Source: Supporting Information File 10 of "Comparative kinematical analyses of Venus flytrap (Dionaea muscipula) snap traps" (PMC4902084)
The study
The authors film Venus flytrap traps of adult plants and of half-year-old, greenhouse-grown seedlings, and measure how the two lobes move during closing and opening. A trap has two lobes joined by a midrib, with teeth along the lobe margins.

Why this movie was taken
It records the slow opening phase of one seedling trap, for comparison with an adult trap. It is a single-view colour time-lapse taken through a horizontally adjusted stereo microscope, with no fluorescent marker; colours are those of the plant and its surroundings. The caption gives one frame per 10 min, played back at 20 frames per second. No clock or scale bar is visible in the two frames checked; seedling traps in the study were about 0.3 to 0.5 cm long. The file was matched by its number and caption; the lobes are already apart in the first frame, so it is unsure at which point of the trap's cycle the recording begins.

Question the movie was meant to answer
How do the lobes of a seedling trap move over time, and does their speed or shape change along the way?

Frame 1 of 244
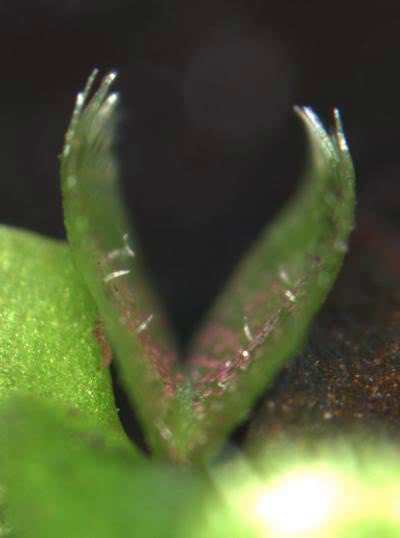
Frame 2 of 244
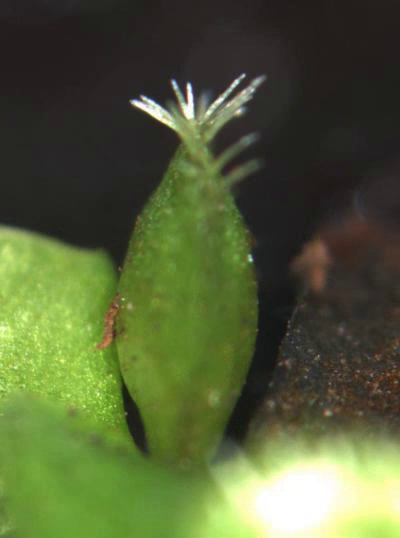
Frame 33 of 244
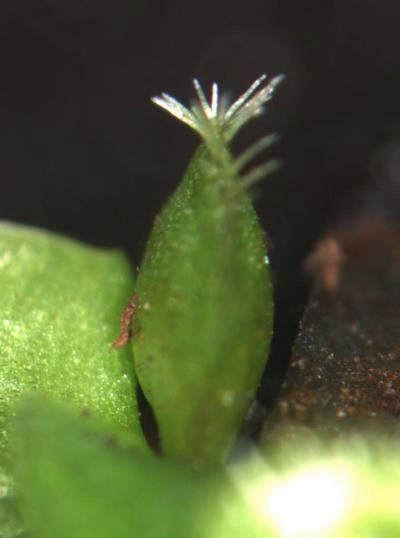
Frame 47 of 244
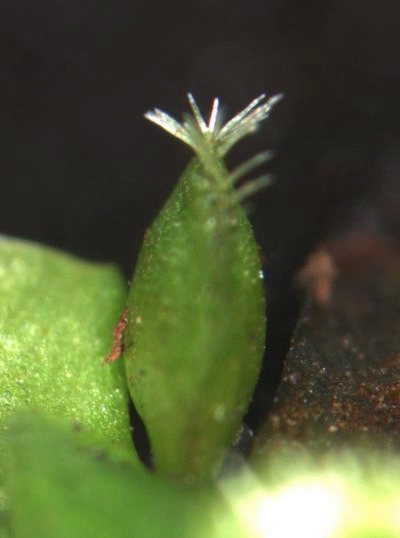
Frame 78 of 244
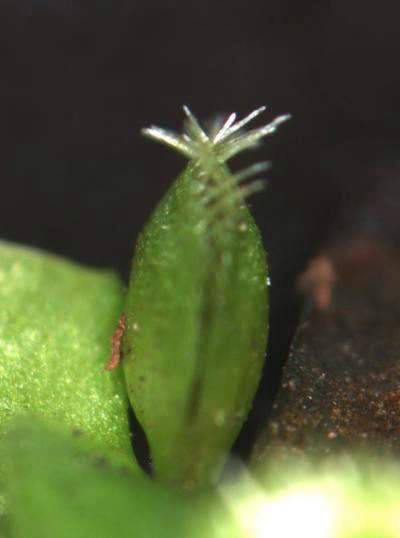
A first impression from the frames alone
The reopening shortfall may be unrecovered blade curvature, not an unrecovered hinge angle. Seen: the ready lobes in frame 1 are a fairly straight V that bends inward only near the top. At the end they are bowed along their length, with the widest point lower on the blade. Rough contact-sheet readings put the lower blades and widest points at nearly the same angle from the base as in frame 1. The tips still lean several degrees further inward on both lobes. Inference: closure may combine rotation near the midrib with extra inward bending, and by about 40 h reopening has mostly restored the rotation. That would mean two processes with different recovery times. The notes treat the shortfall as one number (about 70% of lost width) and do not separate these.

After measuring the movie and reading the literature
Reopened seedling flytrap stays curled near its rims
In the one seedling Venus flytrap filmed, both lobes were still more curled inward near their rims about 40 hours after closing than before it, but the film does not show that the hinge recovered first.

A seedling flytrap was filmed once open (frame 1), then closed, then reopening for about 40 h. The first reader proposed that the missing opening at the end is leftover blade bending, while rotation near the midrib had returned.

What came out against that proposal: direct basal lean recovered only about 60-67% on the right lobe, the least of any segment there, and the left base closes too little to judge. The angle to the widest point is indeed nearly unchanged, but that point slid 50-70 px along the lobe, so it does not show that the same tissue returned. Two recovery times are not seen. Right-lobe time constants are 5-9 h without order from base to tip; on the left the distal part fits fastest and the base slowest.

What stands is the extra distal bowing, on 2 of 2 lobes of this one trap. The outer blade of frame 244 leans about 15 degrees further inward on the left and 8-10 on the right. Shifting the alignment by up to 15 px does not remove it, one rigid rotation of the lobe leaves misfits up to 11 px, and the same trace on frames 240 and 244 differs by at most 0.9 degrees.

Is recovery unequal along the blade, or just partial everywhere? Uniform recovery is rejected on the right lobe in 9 of 9 alignments. On the left it is rejected in 6 of 9 and allowed in 3 of 9. So unequal recovery is firm on one lobe of two, and there the mid-blade returned most, with both the base and the outer blade lagging.

View and focus changed between frame 1 and the rest, and the right lower edge is blurred in frame 1. Roll cannot make both lobes lean inward and lobe lengths agree to about 1%, so a large tilt is unlikely (inference), but a single view cannot exclude a change in which part of the lobe forms the outline.

The cause is untested. Distal angles had flattened by the end, but whether the rims straighten over further days is unknown. No other movie can test it: the adult opening movie has no pre-closure frame and the seedling closure is too coarse.

The source paper plots one lobe distance, apparently normalised to the reopened trap, shows this trap only before and after closing, and measured no curvature. Uneven reopening that does not simply reverse closing is published for adult traps (PMC9353449). What is left is a residual distal bend in one seedling trap, a modest new case.

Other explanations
1. Uniform partial reversal, with more closing bend distally and hence more deficit there (about 25%). For: closure range is larger in the outer blade; left lobe allows it in 3 of 9 alignments, with k about 0.7. Against: right lobe rejects it in 9 of 9 and left in 6 of 9, although the errors cover tracing and a 1-degree allowance, not a 3D change of outline.
2. Pure hinge shortfall (about 5%). For: rotating the frame-1 lobe inward slides the widest point down the blade, part of the reader's cue. Against: predicted widest-point angles near 20 (left) and 27 (right) against 21.4 and 33.0 measured; up to 11 px residual.
3. Change of view, focus or outline identity (about 15% as main cause). For: scene shifts 20-25 px with large frame differences at 40-43; the right lower edge is blurred in frame 1 and sharp in 244, which weakens the right basal figure; the outline of a 3D lobe is not a fixed tissue line. Against: both lobes lean inward, so not roll; chord lengths agree to about 1%; scaling cannot turn a lean near 0 into -14 (inference). Trigger hairs read by eye suggest left mid-to-upper deficit but a near-basal shortfall on the right too, rough.
4. Closing path run backward (compatible with 1). File 9 segment angles are too noisy to decide.

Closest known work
PMC9353449 (opened; read in part), the nearest: Durak et al. 2022, adult-trap reopening with 3D strain maps. Same: reopening is not a simple reversal of closing and is regionally uneven, neutral near the midrib late, with changes above the lobe midpoint and at the rim. Differs: adult traps, strain rather than profile angle; in the passages read, no comparison of reopened with pre-closure shape and no seedlings. What is left as new: a leftover distal inward bend measured against the pre-closure shape in one seedling trap.
PMC9478607 (opened; passages): review; repeats that seedling reopening is slow and homogeneous and its mechanics little known. No residual curvature in the passages read.
PMC4902084 (source, opened): lobe distance only.
PMC13210226 (not opened; abstract opening seen): size and curvature in closing.

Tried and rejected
First minimal-path trace caught the neighbouring leaf's edge on the left; replaced by a seeded normal-direction trace. First time-course run failed as the path shrank; redone with interpolated priors. Angle to the widest point rejected as a tissue measure because that point slides. Left basal recovery rejected: range about 4 degrees. File 9 closing-order test inconclusive, early fractions jump between frames. Left 70-190 px time course is noisy where debris lies on the edge. 'Hinge first, bend later' rejected on the right-lobe base and the time constants.

